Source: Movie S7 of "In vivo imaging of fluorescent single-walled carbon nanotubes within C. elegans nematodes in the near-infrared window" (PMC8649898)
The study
The authors feed C. elegans with single-walled carbon nanotubes wrapped in single-stranded DNA, (GT)15, which fluoresce in the near infrared, to test them as probes for imaging inside living worms. They also test whether the nanotubes harm the worms.

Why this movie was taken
It belongs to the longer-term toxicity test. Ten synchronised adult wild-type (N2) worms were placed on agar growth plates spread with 5 mg/L (GT)15-nanotubes at 20 °C, and the plates were filmed after 4 days. A separate movie shows the control plates (0.1 M NaCl). This is a single brightfield, greyscale view through a 20x objective; there is no fluorescence channel, so the nanotubes themselves are not shown. The printed clock runs from 0 to 1977 s; many frames in the file are repeats. Scale bar 100 µm.

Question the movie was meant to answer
What are the viability and mobility of worms after four days of exposure to the nanotubes?

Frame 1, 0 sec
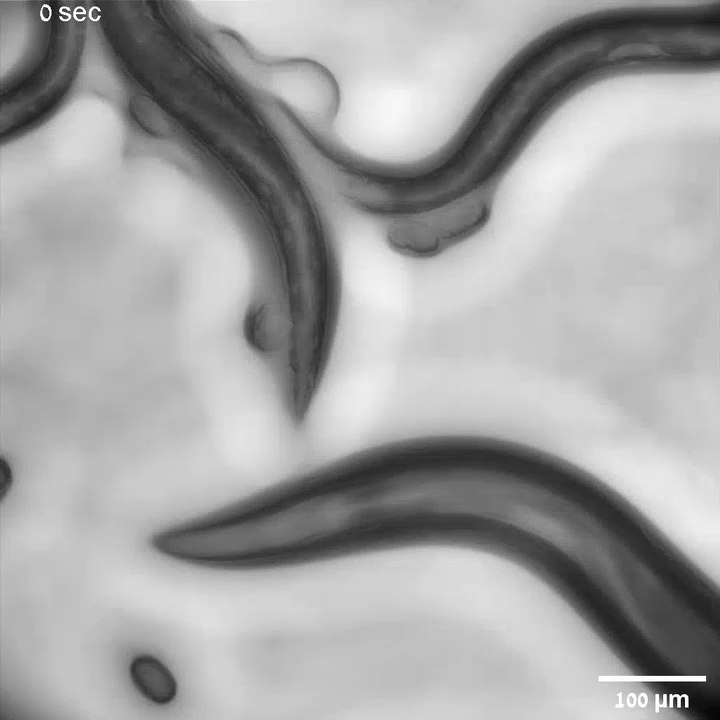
These are *C. elegans* grazing on agar after four days with DNA-wrapped nanotubes. Each worm is a pressurised tube: a flexible cuticle encloses longitudinal body-wall muscle, a pharynx that pumps in bacteria, a 20-cell intestine and the gonad. It crawls when cholinergic motor neurons contract muscle on one side while GABA neurons relax the other, sending bends along the body. Nanotubes eaten with food should enter the gut lumen, so harm to gut, muscle or nerve could appear as slow, uncoordinated or absent crawling. Brightfield cannot show where the nanotubes are.

At the start, parts of at least four worms are in view. They hold smooth, shallow curves with intact outlines, compatible with crawling posture, though one frame cannot prove life or movement. The thickest, roughly 80-100 µm across, is adult-sized, and its blunt taper is probably a head; the sharply pointed end of the worm above it (the central worm) is probably a tail.

A second generation is already here. A thread-like body only about 10-15 µm wide, the size of a young larva, loops against the central worm's flank, and a free oval about 50 µm long matches a laid egg. Some of the mid-sized animals could therefore also be offspring of the original ten. This shows reproduction, not whether its rate is normal. Movement between frames is the evidence needed next.

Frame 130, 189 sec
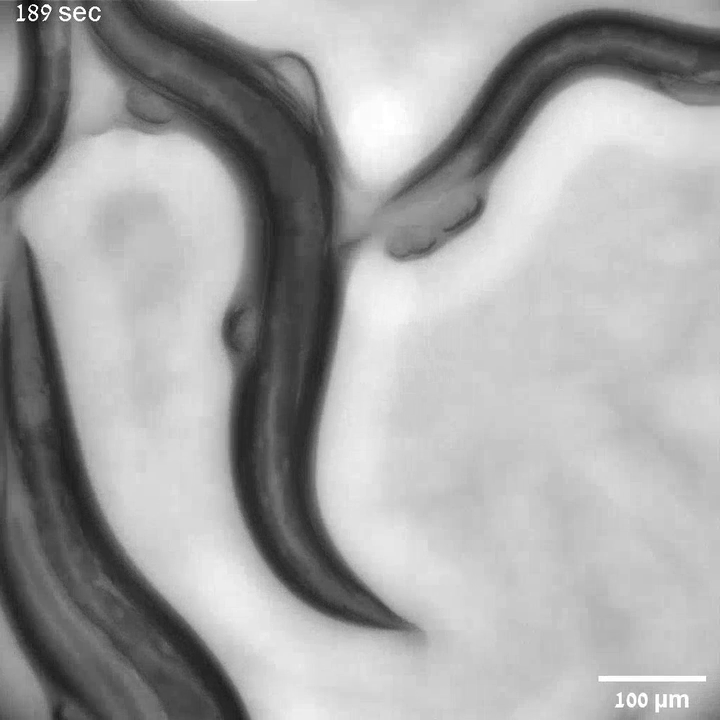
The worms are alive and crawling. The large adult pulls its blunt end back about 350 µm within 30 s (about 12 µm/s), hooks it sideways at 44 s, straightens it again by 52-57 s, then withdraws out of view by about 70 s. If that end is the head, this is a reversal broken by a head swing. From 83 s a large adult enters at the lower edge and moves up the left side, perhaps the same animal.

The central worm first draws its pointed tail back past the attached egg-like oval, then, between 61 and 84 s, pushes it tail-first some 200 µm into open agar, at up to 15 µm/s. It partly withdraws the tail and later extends it again along nearly the same curve. The thinner worm swings its end into a hook, lays it along the central worm's flank, then retracts.

This to-and-fro suggests that direction switching works: in other studies, AVB interneurons and B-type motor neurons drive forward bends, AVA and A-type neurons backward ones. Such shuttling resembles dwelling on food, though contact between neighbours could also trigger reversals.

Four days of exposure has therefore not abolished coordinated muscle contraction in these animals. A milder slowing would need comparison with controls. The free egg stays put until an adult crawls across its site.

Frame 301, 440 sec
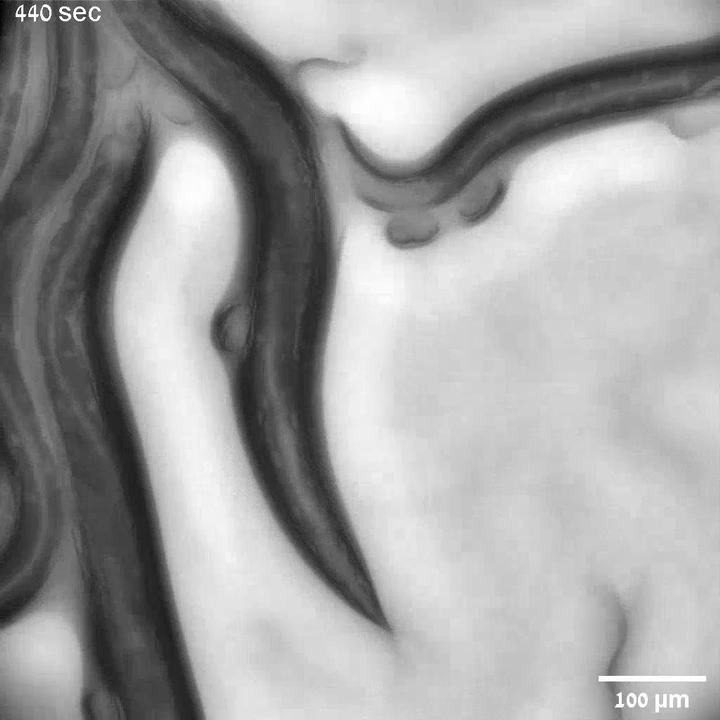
The worms keep shuttling locally, as in food-associated dwelling, a low-speed, high-turning state that in other work is promoted by serotonin and opposed by PDF-1 neuropeptide signalling (PMC10752585). The central worm withdraws its pointed end about 180 µm between 312 and 400 s, then restores it by 440 s almost along its former path. That net displacement is small, and it cannot separate normal dwelling from mild nanotube-induced slowing.

The thinner worm first draws its front back until 321 s, then pushes a slender, rounded end, probably its head, between two touching egg-like ovals and across open agar by 356 s. It then draws back and bends toward the central worm, which looks like foraging, and leaves the ovals further apart. The oval beside the central worm stays put as the body slides past, so it lies on the agar, not in the vulva.

Slender larvae share these tracks: one loops between the central and thinner worms until about 300 s, and one lies along the central worm's flank from about 320 s. Another shows at the open edge of the agar.

At the left, an adult backs off, then advances until several bodies lie flank to flank, probably held partly by a shared water film. Their outlines stay smooth, with no sign of paralysis.

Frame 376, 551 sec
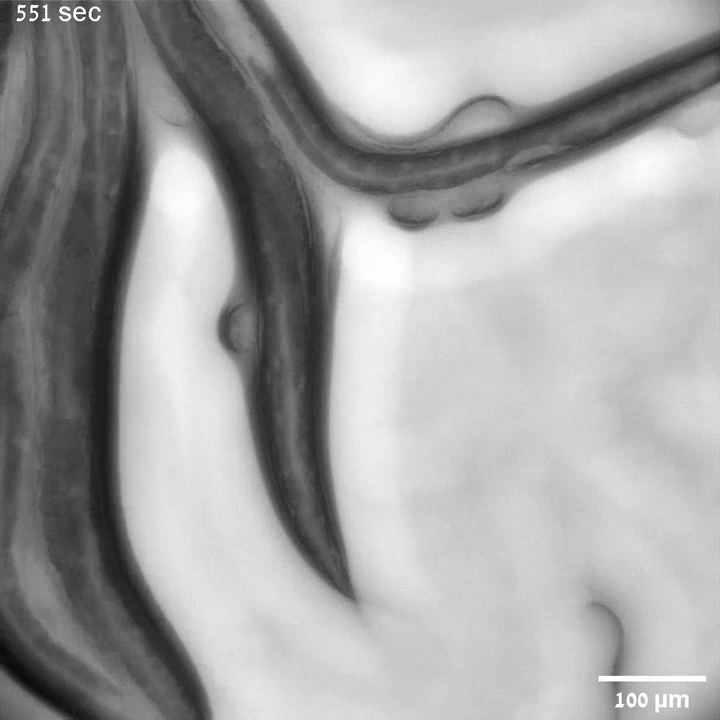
The thinner worm crawls forward round a tight bend. Its lens-shaped mid-body patch advances about 150 µm between 440 and 511 s, mostly before 485 s (about 2.7 µm/s), while its pale front folds sharply upward where it meets the central worm. The freed head lifts, sways through open agar at 471-493 s, then lies down along the central worm's flank by about 515 s; the body then moves only 20-25 µm more by 551 s. The darker gut follows the pale head through the fold, so ventral or dorsal muscle on one side of the neck can shorten strongly after exposure. Head motor neurons such as SMD and RMD probably shape the swing, on weak B-type forward drive.

Larvae about 15-25 µm wide or less stay active beside it. One loops at the junction, another hooks and straightens at the open edge, probably foraging head swings, and the end of a third appears on the central worm's flank by 520 s. Brood size and hatching rate cannot be judged.

The central worm withdraws its tail only about 40 µm, mostly before 500 s, then nearly stops. At the left, an adult advances by 475 s, pauses, and bends abruptly after 532 s with its neighbours alongside. Such stop-and-go crawling fits dwelling; pauses alone are not evidence of toxicity.

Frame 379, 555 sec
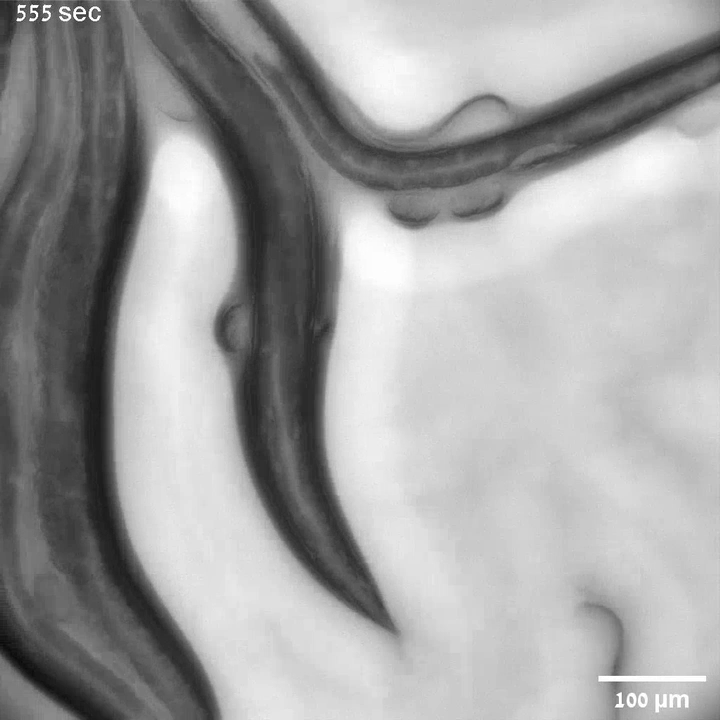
The central worm ends its near-standstill and crawls tail-first, its pointed end advancing about 50 µm in 4 s (roughly 11-13 µm/s). This is slow, as expected of a dwelling worm. The hind body follows a deepening curve rather than sliding as a rigid rod, so body-wall muscle on opposite sides is probably contracting and relaxing in coordination. If the pointed end is the tail, this is a short reversal, probably driven by the AVA and A-type neurons. The egg-like oval beside it hardly moves, so the worm is sliding past it.

A dark notch on the worm's opposite flank now lies about 300 µm from the tail tip. It has crept some 70 µm along that flank since 520 s, nearly all while the adult itself stood still, so it is the end of a larva wedged alongside, not part of the adult's anatomy.

The left-hand adult only slightly deepens its bend, while the thinner worm and its two ovals stay put. The central worm's earlier pause was therefore reversible, not paralysis, though mild slowing remains untested.

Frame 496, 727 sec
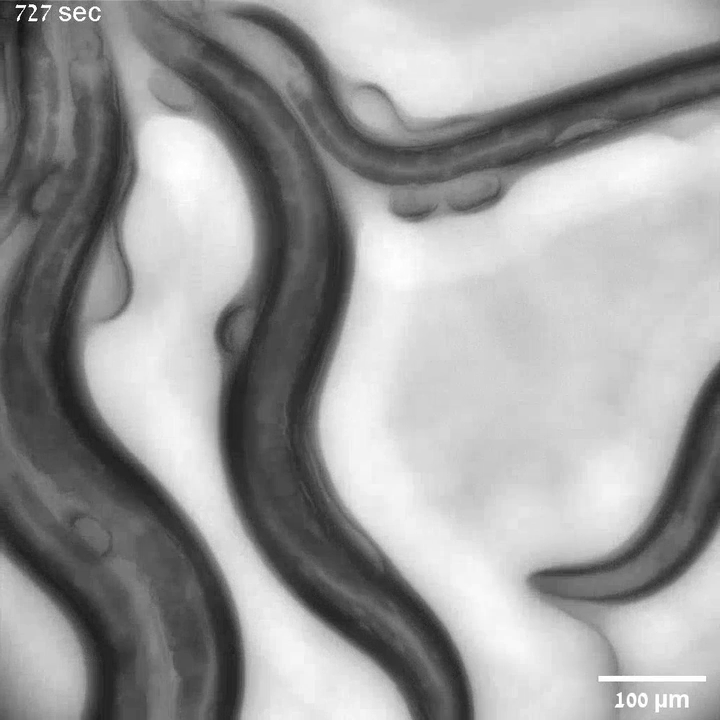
The central worm makes its longest backward run so far. After hovering within about 50 µm until 669 s, it advances tail-first by about 60-70 µm by 700 s and its tail leaves the view before 718 s. The body follows its own S-shaped track, so bends are probably passing tail to head under AVA and A-type neuron drive.

The larva wedged against its flank keeps working tailward faster than the adult, repeatedly bulging out into a loop. Even pressed between an adult and the water film, its body-wall muscle still bends it.

The left-hand bodies bend more deeply. An egg-sized oval shuttles with them, moving about 150 µm headward along the pack between 599 and 682 s and more than half of the way back; it may be in a uterus or trapped between adjacent worms.

The thinner worm slides backward about 55 µm. Its clear, lens-shaped patch moves with it, so it belongs to the body; lying on one side near mid-body, it could be the developing vulva of an L4 larva. Another worm, the forager, enters at roughly 4 µm/s, and larvae keep looping. Mobility spans several body sizes, though whether speeds are normal still needs controls.

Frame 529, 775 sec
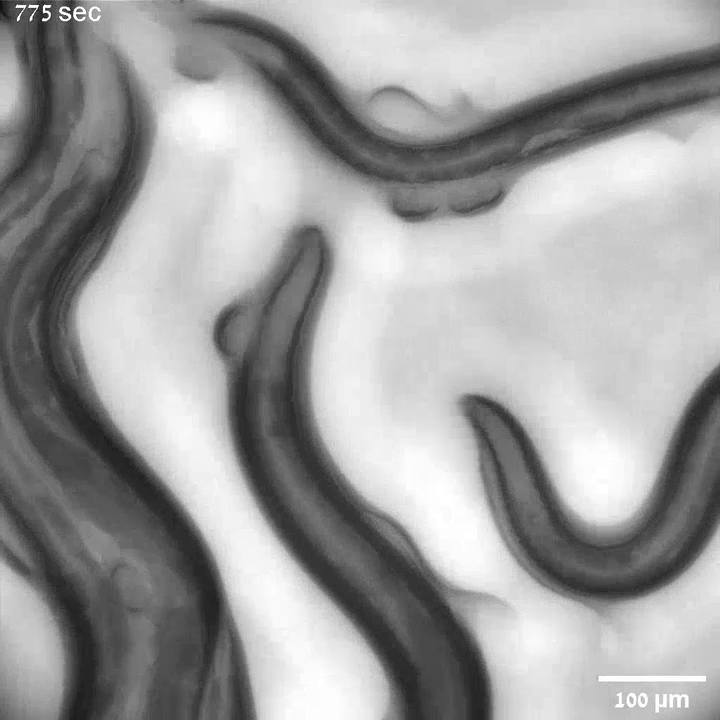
The central worm keeps reversing until its front end slides into view, so nearly its whole body has now passed tail-first through the field. Its tip is blunt and rounded, and a paler stretch about 130-150 µm long precedes the darker intestine. That is probably the pharynx, which supports the earlier reading of the pointed end as the tail. The pale-dark boundary moves at about 7 µm/s from 757 to 766 s, too slow for a vigorous escape. Sustained AVA and A-type neuron drive probably explains it. The egg-like oval stays put as the head passes.

The newly arrived worm advances about 160 µm, mostly after 753 s, while its tip repeatedly curls up and straightens until the front makes a deep U. These look like foraging head swings, driven in other work partly by SMD and RMD head motor neurons.

Larvae still loop and stretch beside the adults. Coordinated reversal and head bending thus persist after exposure; only controls can show whether this slow pace is normal.

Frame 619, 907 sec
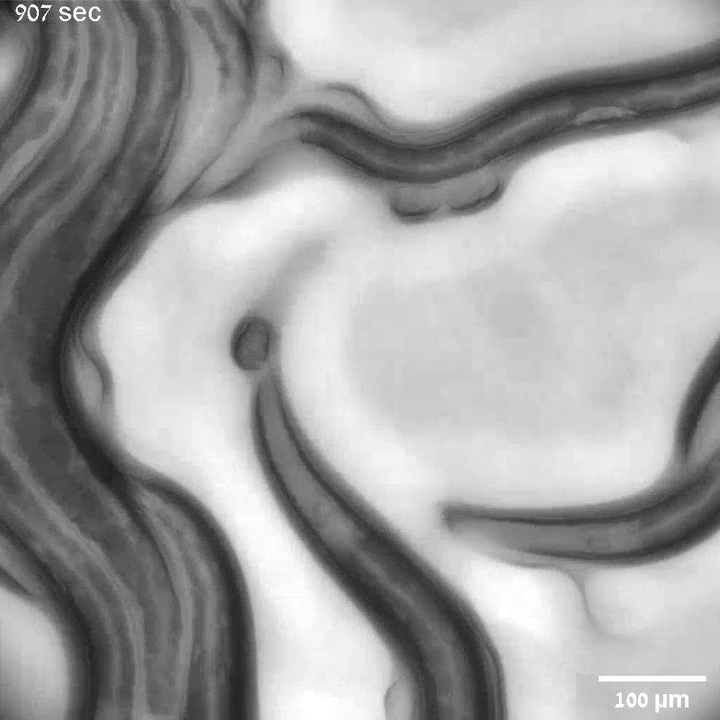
The central worm switches from backward to forward crawling, then back again. Its body first pauses while its head swings sideways into a hook at 806-819 s. The head then straightens and advances, reaching the thinner worm's flank by about 845 s and resting there for some 40 s. From 885 to 907 s it retreats at least 180 µm (about 8 µm/s), and the egg-like oval, dragged only about 20 µm over the whole visit, stands free.

The neighbouring forager presses its tip against the central worm's flank from about 790 to 810 s, backs off, and presses again from about 850 s until nearly 900 s. It withdraws only after the central worm has already begun its own retreat.

These contacts last tens of seconds before anything retreats. Nose-touch avoidance, driven in other work by ASH, FLP and OLQ sensory neurons acting through AVA, is normally a prompt reversal, so it explains them poorly. A spontaneous A-type-driven reversal during dwelling is more likely; mechanical tugging by the shared water film could contribute.

The thinner worm slides back about 50 µm, carrying its lens-shaped patch. More bodies pack flank to flank at the left. N2's npr-1 allele normally suppresses social clumping, so crowding and capillarity probably hold them; water surface tension is known to bind colliding worms on plates (PMC6379388).

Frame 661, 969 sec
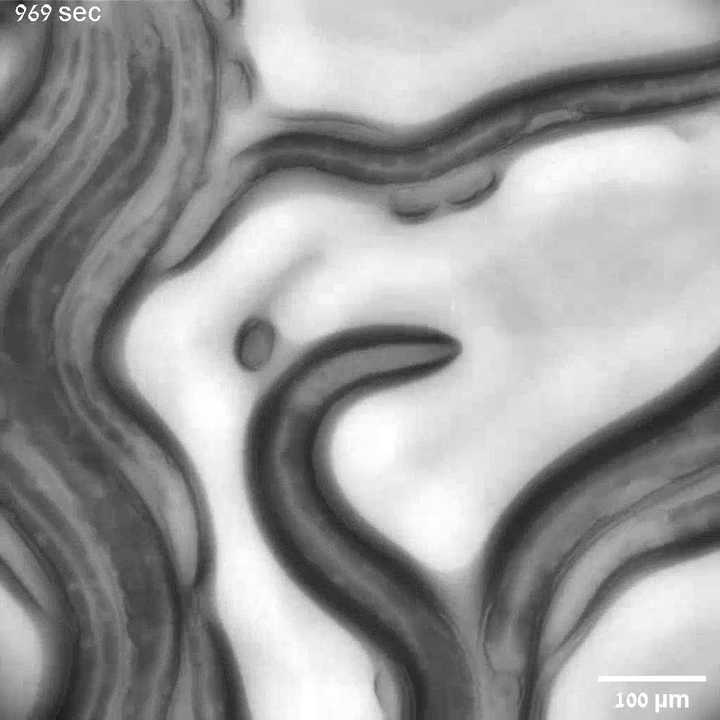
The central worm ends its reversal and switches to forward crawling. It backs up another 50-70 µm by about 938 s while its head swings against the left-hand pack. It stays near or against those bodies until 947 s, then the head bends away and the body advances into a deep C by 969 s. Its pharynx-intestine boundary moves forward at about 8-10 µm/s, so AVB and B-type neurons probably now dominate. The prolonged head contact triggers no vigorous retreat, which weakens nose-touch avoidance as a general explanation for these reversals. A habituated response remains possible.

A thick newcomer touches the central worm's flank by 929-938 s, then turns and slides along it beside the forager. Their contact may have helped prompt the switch.

The thinner worm slides about 50 µm toward the pack, carrying its lens-shaped patch past two nearly stationary ovals, consistent with body anatomy versus laid eggs. At the left, a slender body extends along the adults, obscuring or displacing the former oval.

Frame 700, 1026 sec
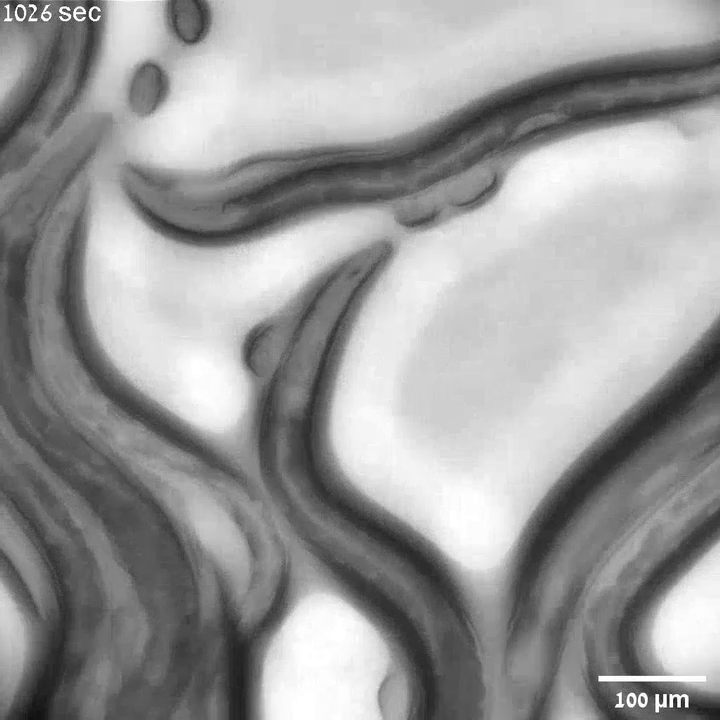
The central worm uses its advance to probe its neighbour, then withdraws. Its head uncurls from the C, reaches the thinner worm's flank by 999 s, hooks along it at 1008 s and overlaps it at 1017 s, then lies about 75 µm back by 1026 s. The pharynx-intestine boundary also moves forward, then back, so this is probably a short crawl and reversal rather than a head swing alone. Its delay, nearly 20 s after first contact, fits a dwelling switch better than a fast nose-touch reflex.

The thinner worm slides only about 20 µm, but its free end peels off the left-hand pack and swings away after 1008 s. A paler stretch ahead of its dark intestine is probably pharynx, supporting that end as the head.

The pack loosens as adults withdraw, exposing two probable eggs. One is drawn about 80 µm after them, probably by the water film. Beside the central worm, a slender body hooks outward, so bending persists across sizes.

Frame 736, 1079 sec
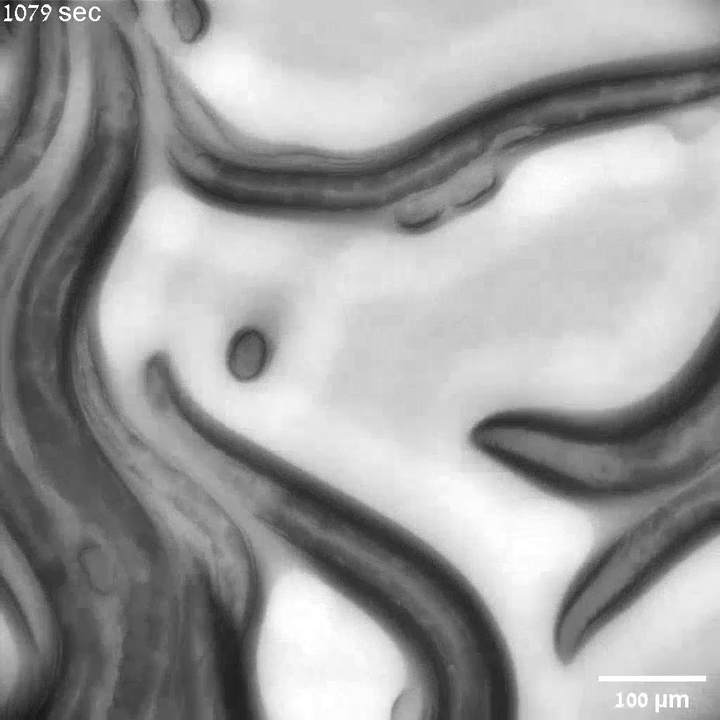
The central worm finishes its withdrawal and probes another neighbour. Its head pulls back about 110 µm by 1035 s and lies against the left-hand pack by 1043 s, then hooks there until about 1070 s before lifting free. While the head bends, the pharynx-intestine boundary retreats and then partly recovers, so a short reversal probably gives way to slow forward crawling. Nearly 30 s against neighbours again triggers no fast retreat, favouring local exploration over nose-touch escape. The egg it uncovers barely moves.

An adult in the pack advances past the thinner worm, its pale front followed by darker intestine, and covers or sweeps away the lower free egg. The thinner worm bends its head upward along this adult but slides only about 20 µm.

The thick newcomer withdraws, then swings its end into open agar after 1061 s. The forager backs out until its tip reappears by 1079 s. Several animals thus switch direction independently, still without showing whether their speed is normal.

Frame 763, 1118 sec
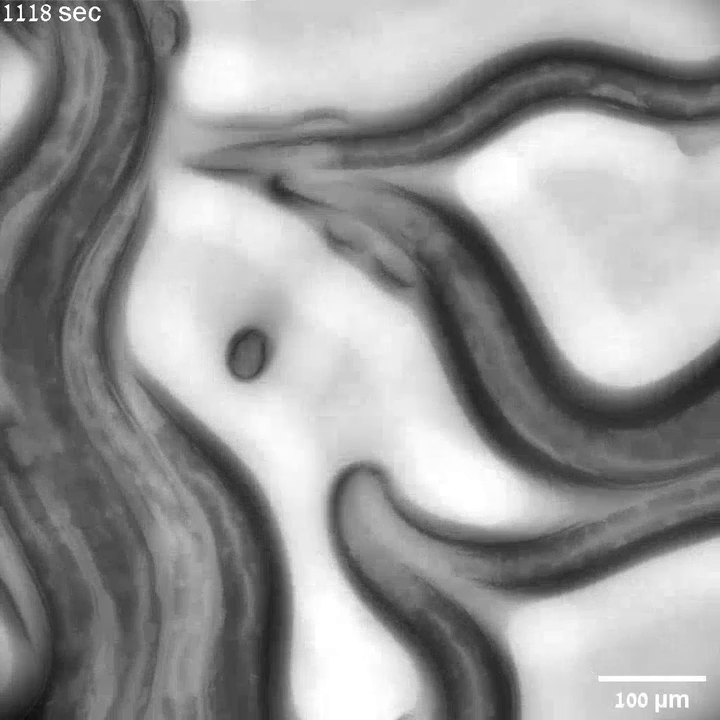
The thick newcomer turns its search into forward crawling. Its tapered end sweeps through open agar until 1096 s, meets the thinner worm's flank by 1105 s, then bends along it by 1118 s. A rounded structure about 130 µm behind the tip, just ahead of darker gut, is probably the pharynx's terminal bulb, making this the head. It advances at roughly 6-8 µm/s, so B-type motor neurons probably dominate. The head shoves both ovals about 95 µm toward the pack, while the thinner worm's lens-shaped patch travels about 100 µm the other way, again separating loose eggs from body anatomy.

The thinner worm's withdrawal begins by 1087 s, before that contact, so this touch did not start it. The central worm holds its head against the pack until 1096 s, then reverses about 150 µm or more as a pack adult pushes up beside it and the forager slides over its flank; either contact could have prompted this. Coordinated switching persists, with speed still uncalibrated.

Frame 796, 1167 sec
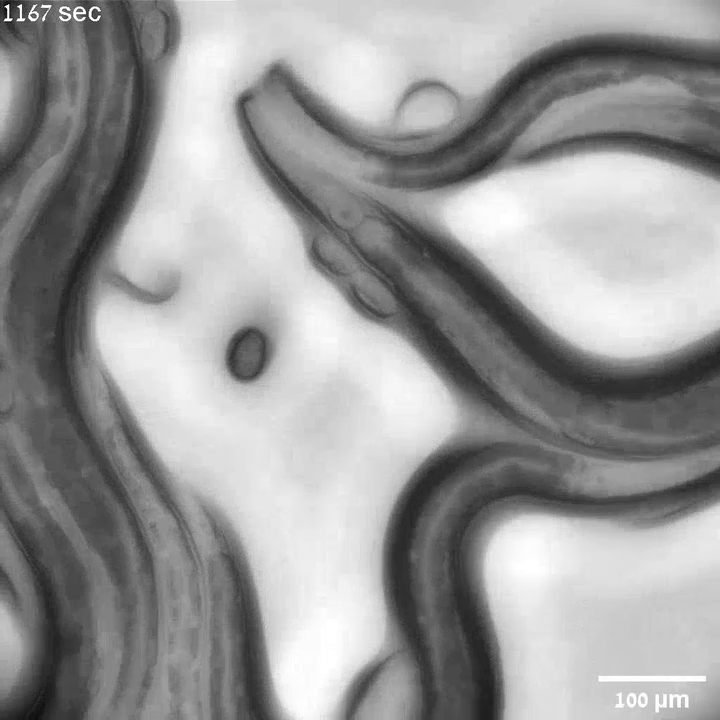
The central worm completes a reversal-then-turn sequence. After backing up, it curls its head into a hook by 1127 s and arcs against the thick newcomer's flank by 1136 s. Its body then follows the head through the bend, redirecting its front by well over 90°. The pharynx-intestine boundary advances roughly 200-250 µm in 49 s (4-5 µm/s), confirming forward crawling rather than a head swing alone. In other work, RIV and SMD motor neurons help drive such steep turns before B-type neurons restore forward bends; contact with the newcomer may also guide this path.

The forager, pressed against its flank until 1140 s, probably loops its front over the turning head at 1149 s, then pulls back.

The newcomer's pharyngeal bulb advances while two loose eggs beside it shift slightly tailward. A fresh adult-sized end slides about 100 µm along the thinner worm between 1158 and 1167 s. One larva arches tightly, and another extends from the pack. Steep turning therefore survives exposure.

